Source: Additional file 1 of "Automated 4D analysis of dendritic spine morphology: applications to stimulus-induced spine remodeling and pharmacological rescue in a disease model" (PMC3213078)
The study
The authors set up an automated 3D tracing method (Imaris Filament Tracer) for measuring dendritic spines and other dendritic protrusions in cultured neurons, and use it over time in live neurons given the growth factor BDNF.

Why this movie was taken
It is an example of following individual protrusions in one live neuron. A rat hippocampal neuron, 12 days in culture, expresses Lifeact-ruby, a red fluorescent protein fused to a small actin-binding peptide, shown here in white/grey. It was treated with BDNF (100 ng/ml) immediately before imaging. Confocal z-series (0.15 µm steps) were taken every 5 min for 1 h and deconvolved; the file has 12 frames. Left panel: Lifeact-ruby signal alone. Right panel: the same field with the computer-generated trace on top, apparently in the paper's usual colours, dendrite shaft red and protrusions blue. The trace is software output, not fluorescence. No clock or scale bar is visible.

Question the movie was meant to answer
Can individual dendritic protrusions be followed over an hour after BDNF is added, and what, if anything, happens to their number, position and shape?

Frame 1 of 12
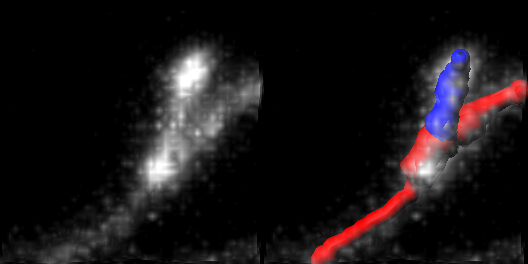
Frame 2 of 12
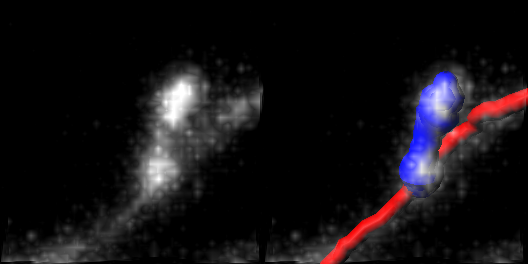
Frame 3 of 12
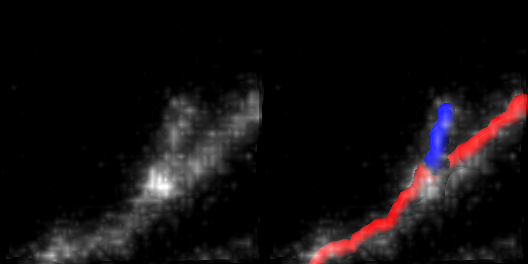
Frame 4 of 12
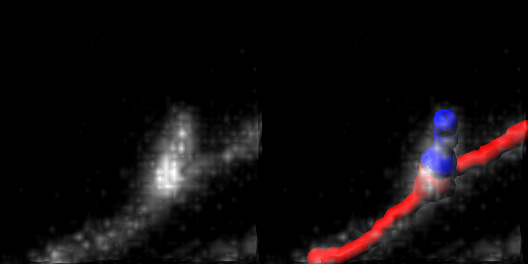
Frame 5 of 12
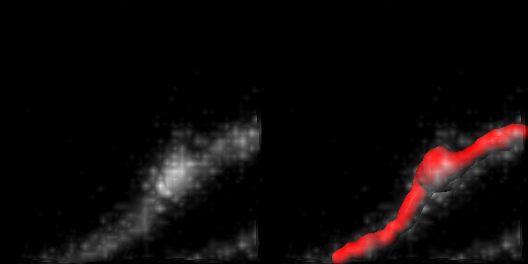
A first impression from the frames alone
A basal actin accumulation outlasts its protrusion, and actin later builds outward from nearly the same site. Seen: Lifeact-ruby stays concentrated at the base while the head empties (frame 3) and the stalk disappears (frame 5). It tightens in frame 6, and a new actin-rich column rises from about the same place from frame 7. Known: shaft actin patches have been proposed as filopodial outgrowth points. Inference: the site may remember a protrusion, through a retained synaptic contact or assembly machinery, so loss and gain would be one site switching state rather than independent events. It is not static: it dims in frames 5 and 8.

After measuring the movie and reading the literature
Actin lingers where a shrinking neuron spike regrows
In one filmed nerve-cell branch, a bright actin spot stays put while the spike on it shrinks almost to nothing and grows again; whether the spike ever fully disappeared is unsettled, and actin spots that outlast such spikes had already been reported.

The tests that would show site memory cannot be run here: there is no membrane or synaptic marker, no untreated movie and no comparison with patch-free shaft. What follows concerns one protrusion in one neuron.

The core of the observation is real. In all seven of frames 1-7 the brightest point on the shaft stays between x 157 and 174, at 2.3 to 3.1 times the median shaft signal. Over frames 1-5 the signal outside the base falls from 553 to 31 units, while the base falls only from 214 to 158; outer signal then climbs to 238 by frame 12. Overall brightness recovers late, so simple bleaching does not explain it.

Was the protrusion really lost? I compared how far signal extends above and below a fitted shaft midline. Frames 3, 4, 6 and 7 show a clear protrusion (27-42 px excess). Frame 5 shows a weak residue (7-10 px, against a patch-free SD of about 4.5). The software traced nothing there, but the paper's Figure 4d, apparently the same event from another angle, has a faint stub at 20 min. I favour shortening to a stub and re-extension (about 60%) over full withdrawal and new growth (about 25%). Sampling every 5 min and a marker that labels actin, not membrane, leave this open.

Other measurements count against the first description. Outgrowth is already clear in frame 6. The frame-6 spot tightens but does not gain signal. In frame 8 the brightest shaft point is elsewhere, and later the bright feature is largely the column itself. The shaft bends without a landmark, so 'same site' is approximate. Neither of the two other movies shows the cycle; movie 3 has one spot just ahead of an outgrowth.

The authors describe a thin protrusion undergoing extensive remodelling. They name retraction followed by growth at the same location as a prior model, and say full retraction with re-emergence at one locus was not evaluated. Figure 3 shows only population averages.

The general phenomenon is in print. Galic and colleagues report actin accumulation at nodes that form before filopodia start and persist after they collapse, with 89% of filopodia emerging from pre-existing patches. A 2019 study finds patches at spine bases and shaft synapses that hold position for an hour.

What remains new is only the quantitative question: does a leftover patch raise the chance of regrowth above that of patch-free shaft? This movie cannot answer it.

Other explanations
1) Full withdrawal, then new growth from the same persistent patch (the finding's reading): about 25%. For: no traced protrusion in frame 5, outside signal only 31, weak stub measure. Against: stub in Fig. 4d, frame-5 maximum asymmetry 12-21 px above the patch-free maximum. True site memory is an untested subset. 2) Tilt or projection, the protrusion swinging towards the viewing axis: about 10%. For: the movie is a 3D rendering seen at a different angle from Fig. 4d, and the shaft bends. Against: shortening also appears in Fig. 4d, and base plus outer signal falls (767 to 188, frames 1-5) rather than stacking on the base. A fall in brightness could hide part of this. 3) Two neighbouring sites in a shifting shaft taken for one: about 5%. For: no landmark, bright position moves x 157-186. Against: no second focus in frames 5-7. 4) Brightness, focus or deconvolution artefact alone: under 5%; may explain some dimming in frames 5 and 8, not a redistribution within frames.

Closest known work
Nearest: PMC4381785 (Galic 2014; opened). Cultured hippocampal neurons, F-actin marker plus cytosolic reference: actin accumulates at nodes that 'form before filopodia initiation and persist after filopodia collapse'; 89 +/- 6% of filopodia emerge from pre-existing patches. Same: the patch precedes and outlasts protrusions. Differs: faster imaging, volume control, no BDNF; I found no measure of repeat growth from one patch in the passages read. PMC6669925 (EMBO J 2019; opened): patches at spine bases and shaft synapses, stable in position over 60 min, fewer after Arp2/3 or formin inhibition; no single protrusion followed through loss and regrowth in the passages read. PMC5435805 (review; opened): patches suggested as filopodial outgrowth points, citing Korobova and Svitkina 2010, not found to open. Source PMC3213078 (opened): same-site retraction and regrowth is a named prior model. PMC3162601 (abstract opening only): myosin IIB determines where spines form. LEFT AS NEW: only whether one patch is re-used above chance, which this movie does not test.

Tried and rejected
Shaft axis from the red trace is unreliable near the patch, so heights above it were dropped; flank ratios there were replaced by ridge medians. The stub test found the protrusion clearly in frames 3, 4, 6, 7 but only weakly in frame 5, so I lowered the 'never fully withdrew' reading from 70% to 60%; its patch-free SD comes from the same columns used for the fit and may be too small. Checks failed on code errors (rerun as 5 and 16). Movie 3 shaft is cut by the image edge, so its hot spots were not counted as repeats. Simple bleaching rejected because brightness recovers. Literature searches found no openly available direct test of repeated emergence from one dendritic patch. Cannot be run here: membrane or synaptic marker, inhibitor, untreated control, regrowth rate at patch-free shaft.

